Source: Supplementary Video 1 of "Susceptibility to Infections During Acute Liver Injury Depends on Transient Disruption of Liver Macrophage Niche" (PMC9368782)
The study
The authors give female C57BL/6J mice (8-10 weeks) an oral acetaminophen overdose (600 mg/kg) to injure the liver, and study the resident liver macrophages (Kupffer cells) and how the liver handles bacteria in the blood at 12, 24 and 72 h, 7 and 15 days afterwards.

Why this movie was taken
To film Kupffer cells and circulating bacteria in the liver of living, anaesthetised mice by intravital confocal microscopy. Red: Kupffer cells, labelled by injected anti-F4/80 antibody. Green: E. coli expressing GFP, injected intravenously (5x10^7 per 20 g mouse). Yellow: red and green overlap. The film opens with a title card, "Bacterial catching, Control"; the text suggests that groups at the later time points follow one after another, but their order is not confirmed. The assay covers the first 5 min after injection, measured every 10 s; no clock is seen in the frames checked. A scale bar is drawn without a readable length.

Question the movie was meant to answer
Do Kupffer cells catch circulating E. coli, and does this differ between control mice and mice at different times after acetaminophen?

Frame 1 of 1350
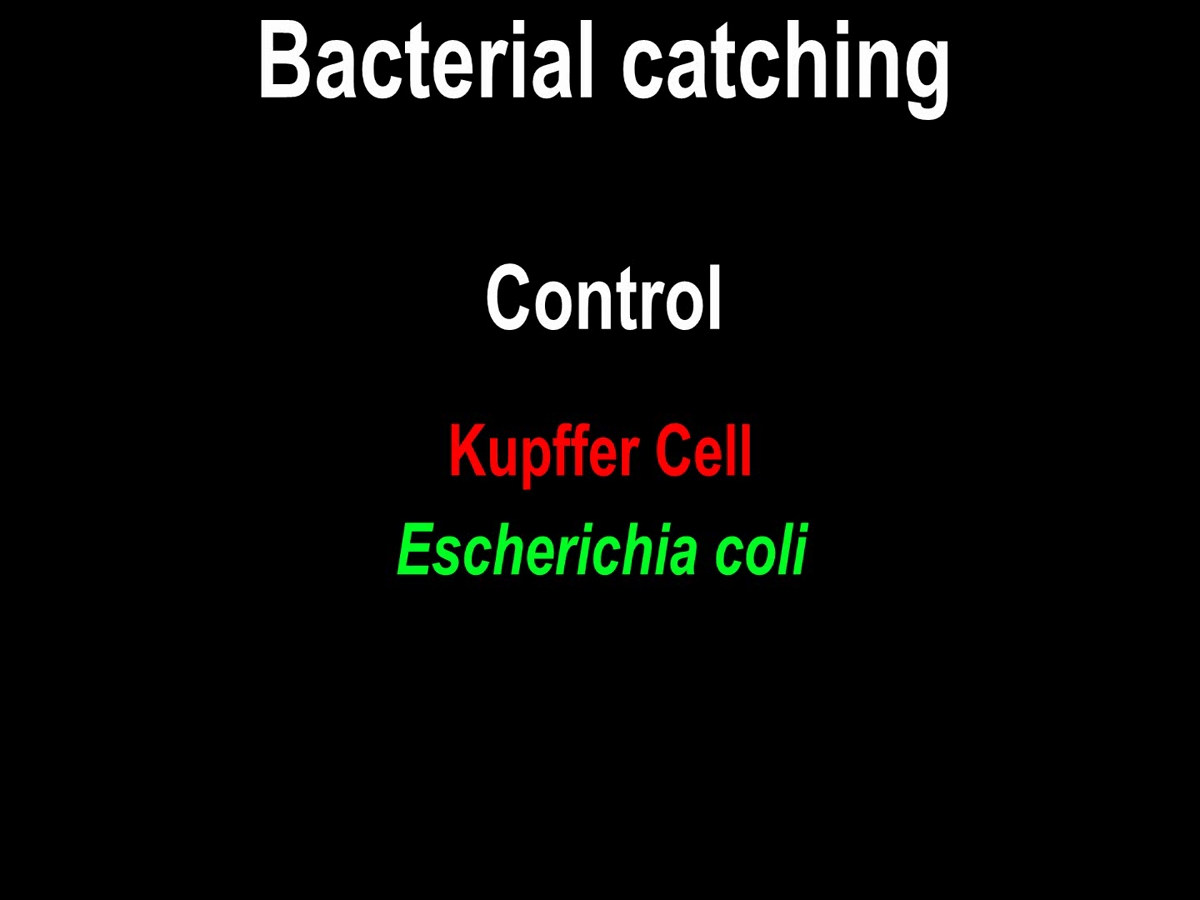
The system is the liver's blood filter. Portal and arterial blood percolates slowly through the sinusoids, narrow capillaries lined by fenestrated endothelium and flanked by plates of hepatocytes. Kupffer cells, the resident macrophages, sit inside these channels, anchored to the wall with their bodies and processes exposed to the flow. In other work they bind passing bacteria within seconds to minutes, through complement receptors such as CRIg and through scavenger and lectin receptors, then engulf and acidify them, which keeps gut-derived and bloodborne microbes from reaching other organs.

Here, anti-F4/80 antibody marks the Kupffer cells and GFP marks the injected E. coli. A bacterium that stops and stays on an F4/80-positive cell will report capture; overlap alone cannot separate binding from ingestion or killing. Acetaminophen overdose kills mainly centrilobular hepatocytes, through the toxic metabolite NAPQI, and in other studies it also depletes resident Kupffer cells, with monocyte-derived macrophages later entering. The experiment asks whether capture fails with that loss and returns during repair.

No tissue is visible yet: the opening card only announces the control group, so this first sequence should provide the uninjured baseline. The frame says nothing yet about Kupffer cell density or bacterial load.

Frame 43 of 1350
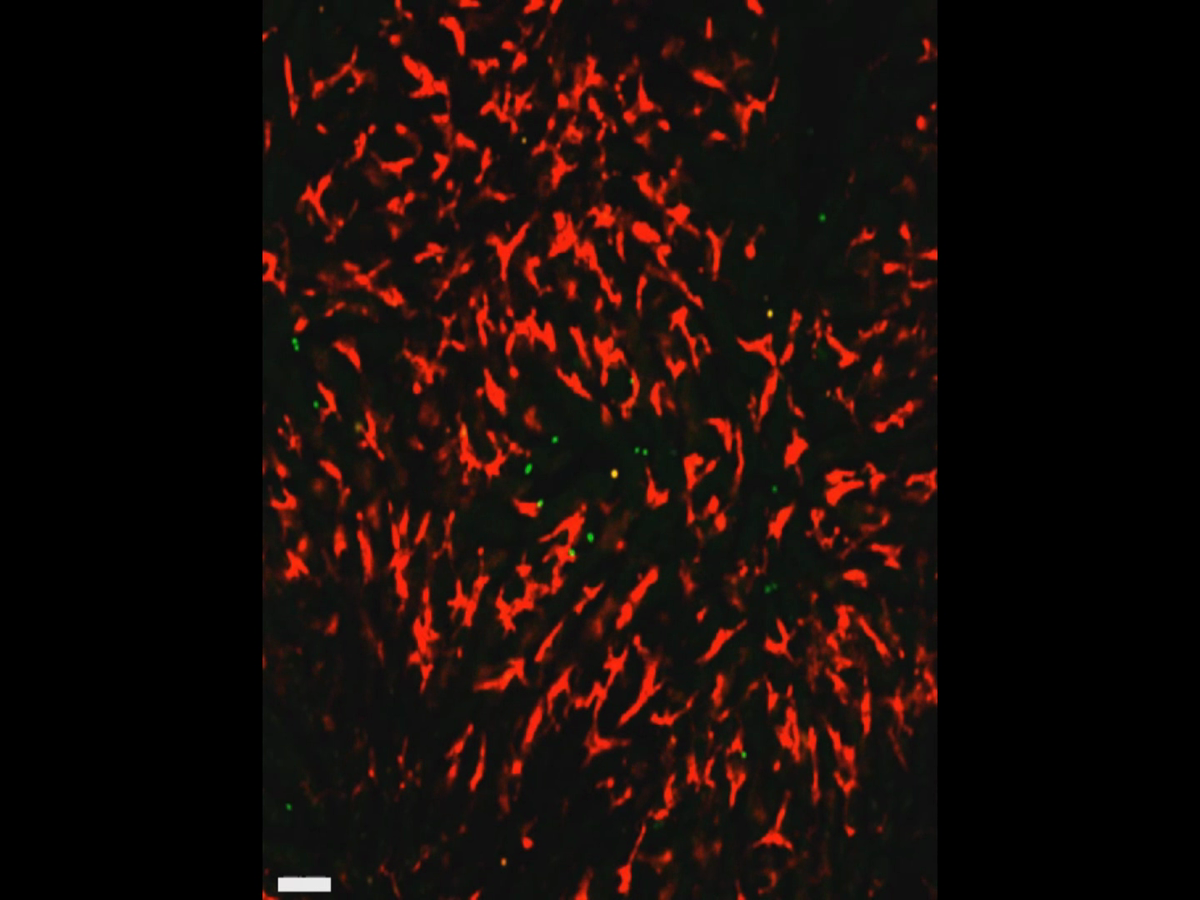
The first E. coli have reached the sinusoids of the control liver, where a dense population of Kupffer cells already stands in their path. The F4/80-positive cells are elongated and branched, and many run parallel to their neighbours, as expected for macrophages stretched along sinusoid walls. They keep their places while the blood changes: almost no GFP bacteria are visible at first, then roughly twenty separate ones appear across the tissue.

A few bacteria touch the edge of a Kupffer cell body or process, which could be the first binding. Many others, including a cluster in the Kupffer-poor central area, have no labelled cell beside them. They may be in transit, held by endothelium, or next to a macrophage outside the focal plane; only staying put will show capture.

Two small spots carrying both signals were already there, just as bright, before any bacteria appeared; they dim only while the tissue shifts briefly, then return in the same places. They are probably autofluorescent, so overlap alone should not count them as catches.

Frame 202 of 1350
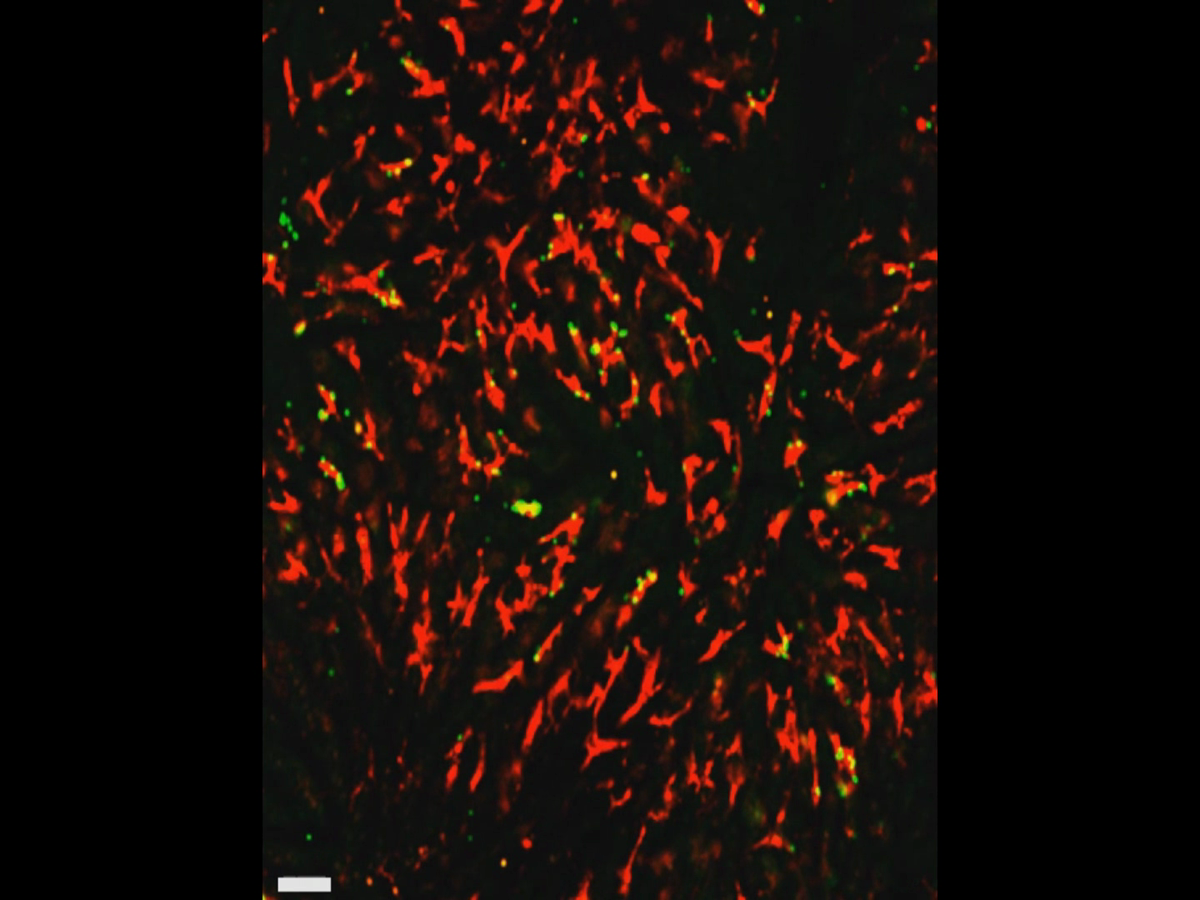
The control Kupffer cells are now catching E. coli, and they do it without moving: the sinusoidal flow brings the bacteria to them. GFP spots settle on F4/80-positive bodies and processes early in this interval, and many stay there while more join them, which meets the test for capture. The bound load climbs quickly to about ninety bacteria that hold their places, then levels off about halfway through the interval. By then about two thirds of visible bacteria lie on Kupffer cells, which cover only about a sixth of the tissue. Receptor binding probably holds them; ingestion cannot be judged here. The plateau could mean that fewer bacteria arrive, or that binding sites are filling.

The load is uneven. One small Kupffer cell beside the central Kupffer-poor area is almost covered by bacterial signal, while about four in five Kupffer cells carry none. Local blood delivery probably explains much of this, though binding capacity may also differ between cells.

Bacteria in that central area keep being replaced by others, so they are probably in transit. A cluster near one edge of the tissue persists without an F4/80-positive partner, perhaps held by endothelium or an out-of-focus macrophage. The two early double-signal spots stay in place at constant brightness, still consistent with autofluorescence.

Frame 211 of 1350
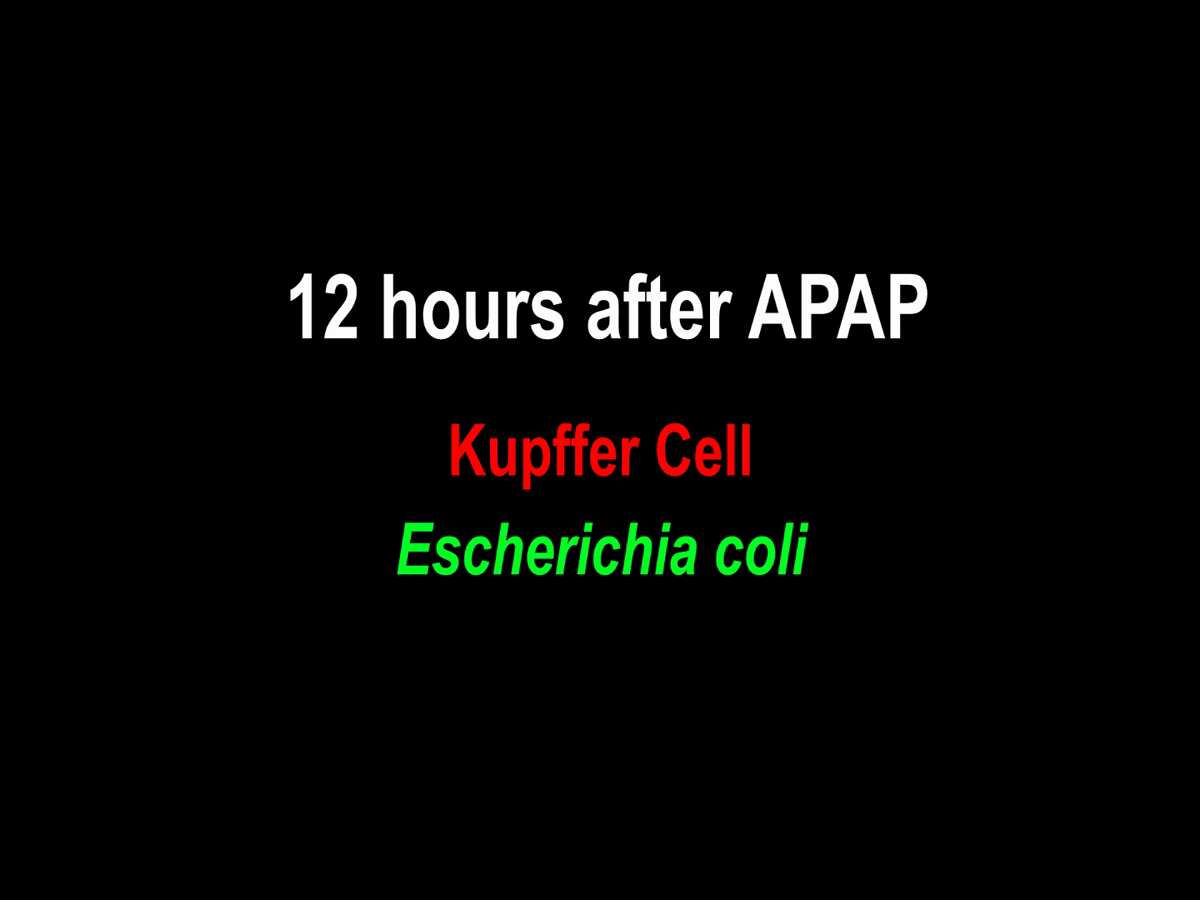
The control liver ends its sequence with captured E. coli still on its Kupffer cells, including the heavily loaded cell beside the central Kupffer-poor area. Both signals dim together in an edited fade, so this is neither F4/80 loss nor quenching or killing of the bacteria.

The next liver, presumably from another mouse, is 12 hours past acetaminophen, but no tissue is visible yet. In other studies, centrilobular hepatocytes are by then dying from NAPQI-driven mitochondrial damage, and sinusoidal endothelium is injured, with congestion that can disturb flow. Resident Kupffer cells may already be declining, while monocyte-derived replacements typically become prominent later.

Capture could therefore fail in three ways: too few Kupffer cells, weaker binding by the survivors, or bacteria not reaching them. Sparse F4/80-positive cells would favour the first; bacteria passing intact cells without stopping, the second; and regions that bacteria never enter, the third.

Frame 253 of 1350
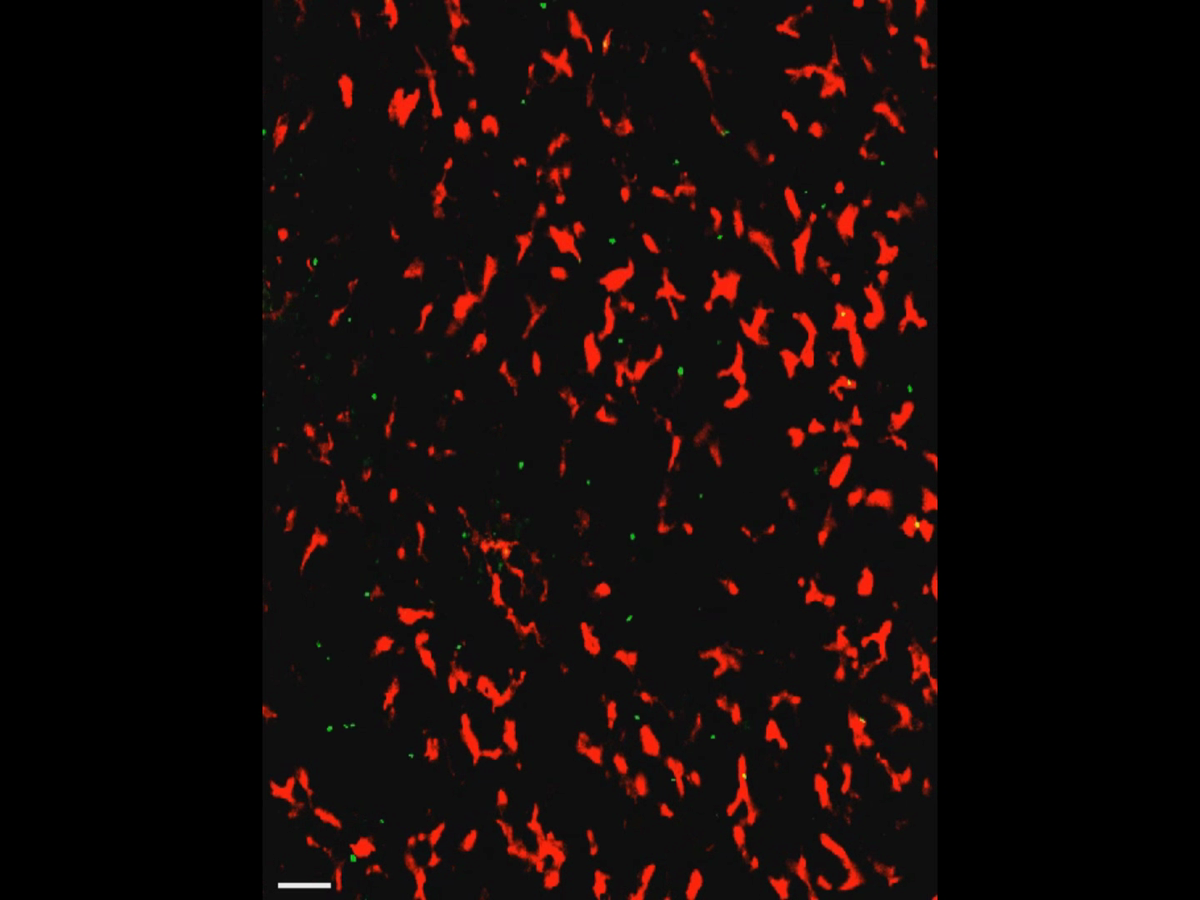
At 12 hours after acetaminophen, this liver still has many Kupffer cells, and E. coli have just reached them. No GFP bacteria are visible when the tissue first appears; then about fifty appear together, scattered across it, so blood still reaches most of this area. That weakens two explanations for failed capture here, wholesale macrophage loss and blocked delivery. F4/80-positive cells do cover about a quarter less of this field than of the control field, which could be partial loss or a difference in field, focus or contrast. The macrophages of the upper tissue drop out of one early image and then return to the same places, as expected if the tissue moved briefly in depth; this is neither loss nor recruitment.

Only about eight bacteria overlap Kupffer cells, mainly where the macrophages are dense and large. These overlaps appear with the bacteria, so they may be first contacts. Most bacteria lie in gaps, including the region where F4/80-positive profiles are small and thin, perhaps injured cells or merely cells cut at another depth. Early control bacteria were also mostly unattached, so weaker binding can be judged only by whether these settle.

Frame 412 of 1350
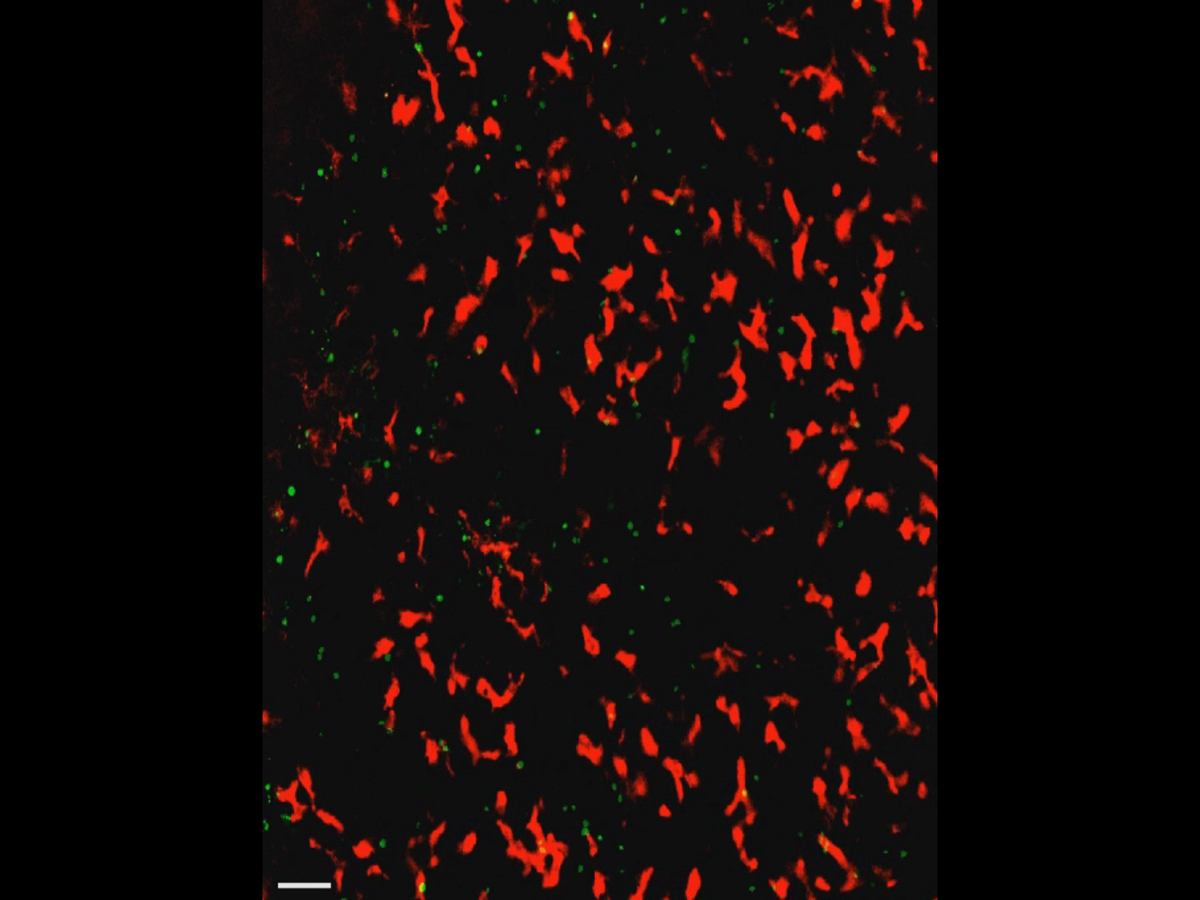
At 12 hours after acetaminophen, the Kupffer cells are in place and in contact with the blood, but they hold few of the E. coli that reach them. Visible bacteria more than double over the interval. Only about a fifth lie on F4/80-positive cells, little more than the eighth or so expected if bacteria were scattered regardless of the macrophages, whereas in the control about two thirds did. Several early overlaps on large, dense Kupffer cells are gone soon after. A few contacts last, such as those on a branched cell and a curved cell in the lower tissue, and their number creeps up to about fifteen, so capture is reduced rather than absent. No cell becomes coated like the heavily loaded control cell, which argues against saturation.

Between the macrophages, most bacteria change position at first and are probably circulating. Later, more than forty stay put over several successive images, about three times as many as are held on Kupffer cells. These may be lodged on injured endothelium or in congested sinusoids, or held by macrophages out of focus.

With macrophages present and bacteria arriving, weaker binding now looks likelier. Lost receptors, or less complement made by injured hepatocytes, could cause it. A general loss of phagocytosis is less likely: after the same oral dose, Kupffer cells took up more latex particles at 12 hours in other work (PMC2410252). Altered local flow remains possible, and small F4/80 changes along one edge probably reflect focus drift.

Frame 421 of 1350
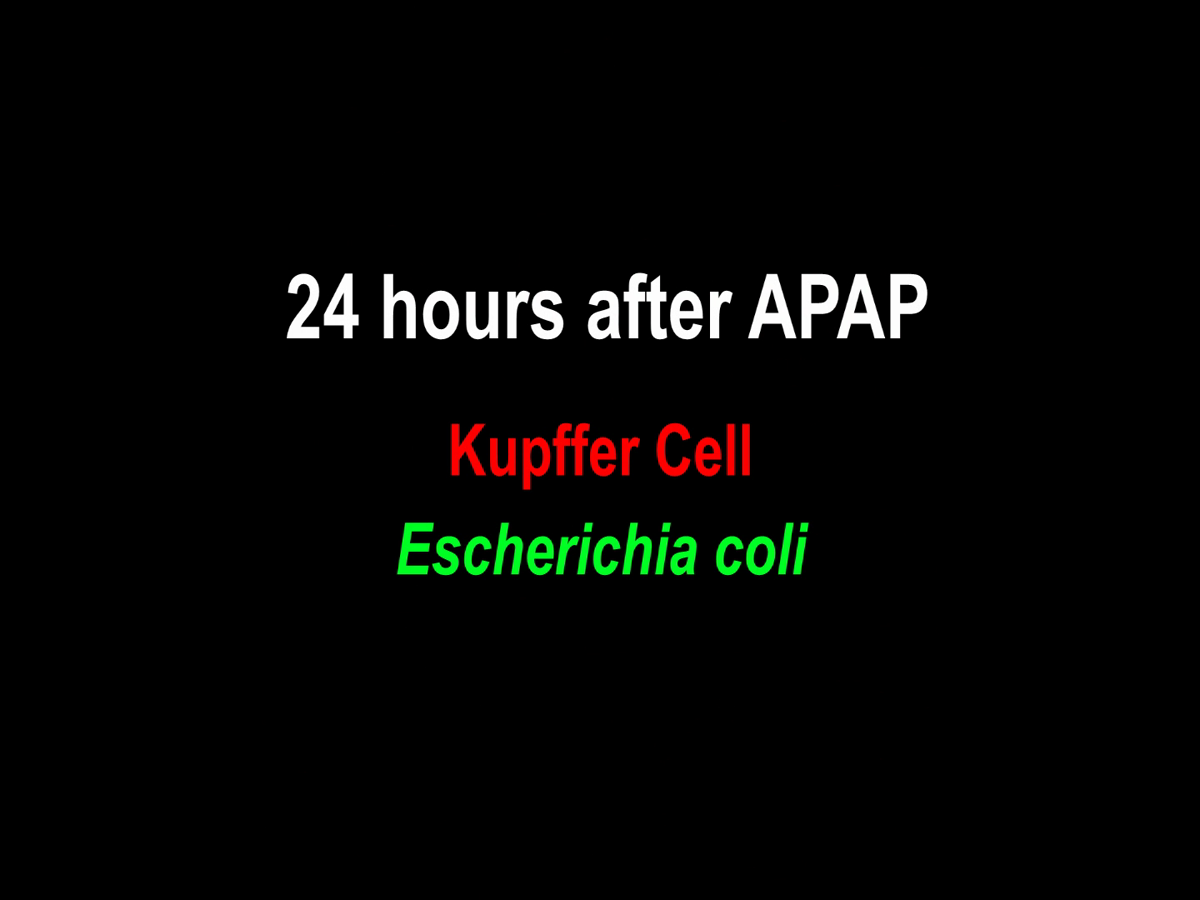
The 12-hour liver ends its sequence with most Kupffer cells still lightly loaded, and with E. coli lodged between them as well as passing. In the last moments before the edited fade, several bacteria without an F4/80-positive partner hold their positions, while a few overlaps on Kupffer cells disappear. The lodged bacteria are perhaps on injured endothelium, in sluggish or congested sinusoids, or on macrophages out of focus. Their presence makes uniformly faster flow a poorer explanation for the weak capture.

The next liver is 24 hours past acetaminophen, with no tissue visible yet. In other studies, injury peaks around now and resident Kupffer cells fall between 24 and 48 hours (PMC7880414), while neutrophils and monocytes are arriving. Sparse F4/80-positive cells would add cell loss to poor binding; bacteria confined to some areas would suggest perfusion failure. Incoming monocytes may carry too little F4/80 to be seen.

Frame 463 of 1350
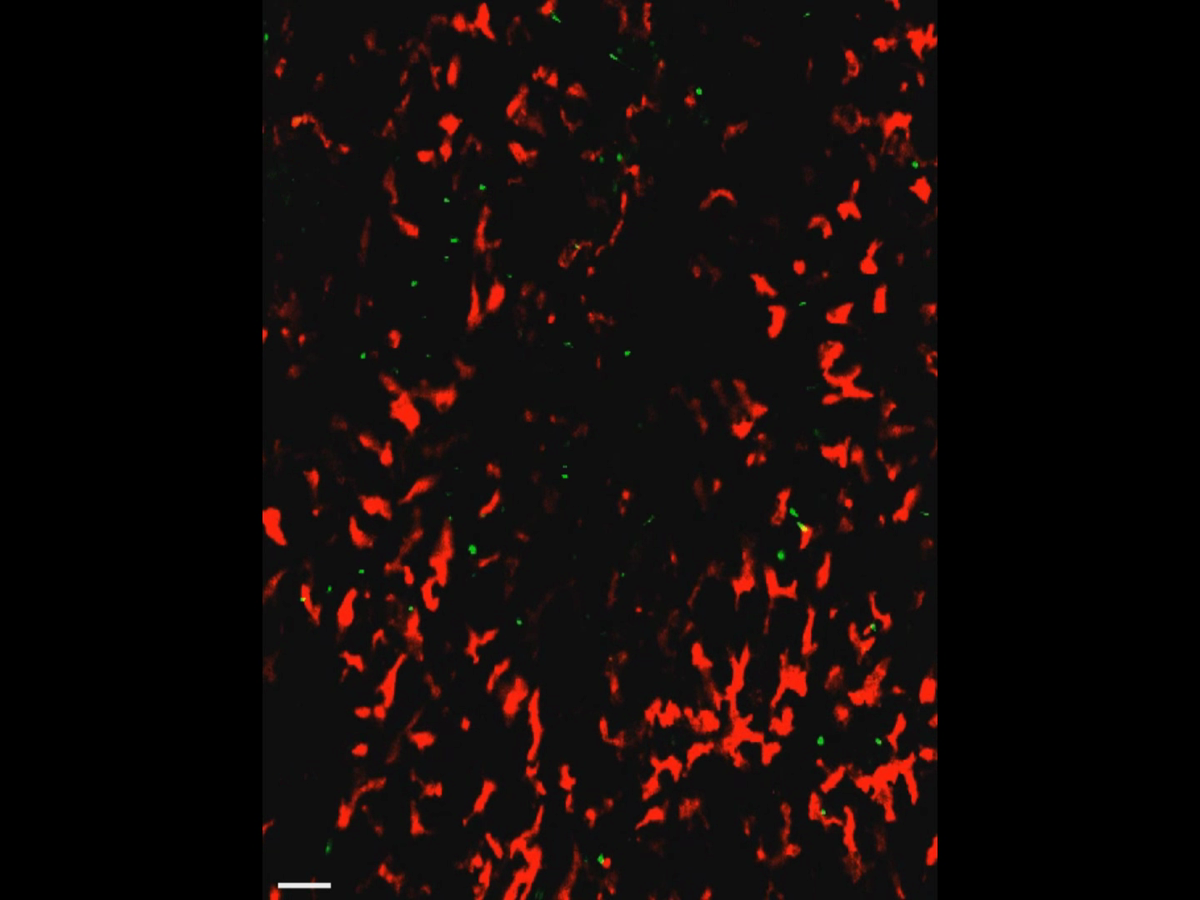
At 24 hours after acetaminophen, this liver still has many large, branched Kupffer cells, and the first E. coli have just entered its sinusoids. The expected heavy macrophage depletion is therefore not evident here, although F4/80-positive cells cover about a third less of this field than of the control field, so partial loss is possible. The macrophages of the upper tissue fade from one early image and return to the same places while those below stay put, so this is brief movement in depth rather than loss or recruitment.

Blood is still reaching the central area, where F4/80-positive profiles are small and faint, because several bacteria appear there. That argues against complete perfusion failure. This area could be injured centrilobular tissue, but the control liver also had a Kupffer-poor zone.

About fifty bacteria are now scattered through the tissue, some as short streaks that suggest movement, and only a few overlap Kupffer cells. One GFP spot present before the others holds its place between Kupffer cells, perhaps an early arrested bacterium or autofluorescence. Whether binding is weak depends on what settles next.

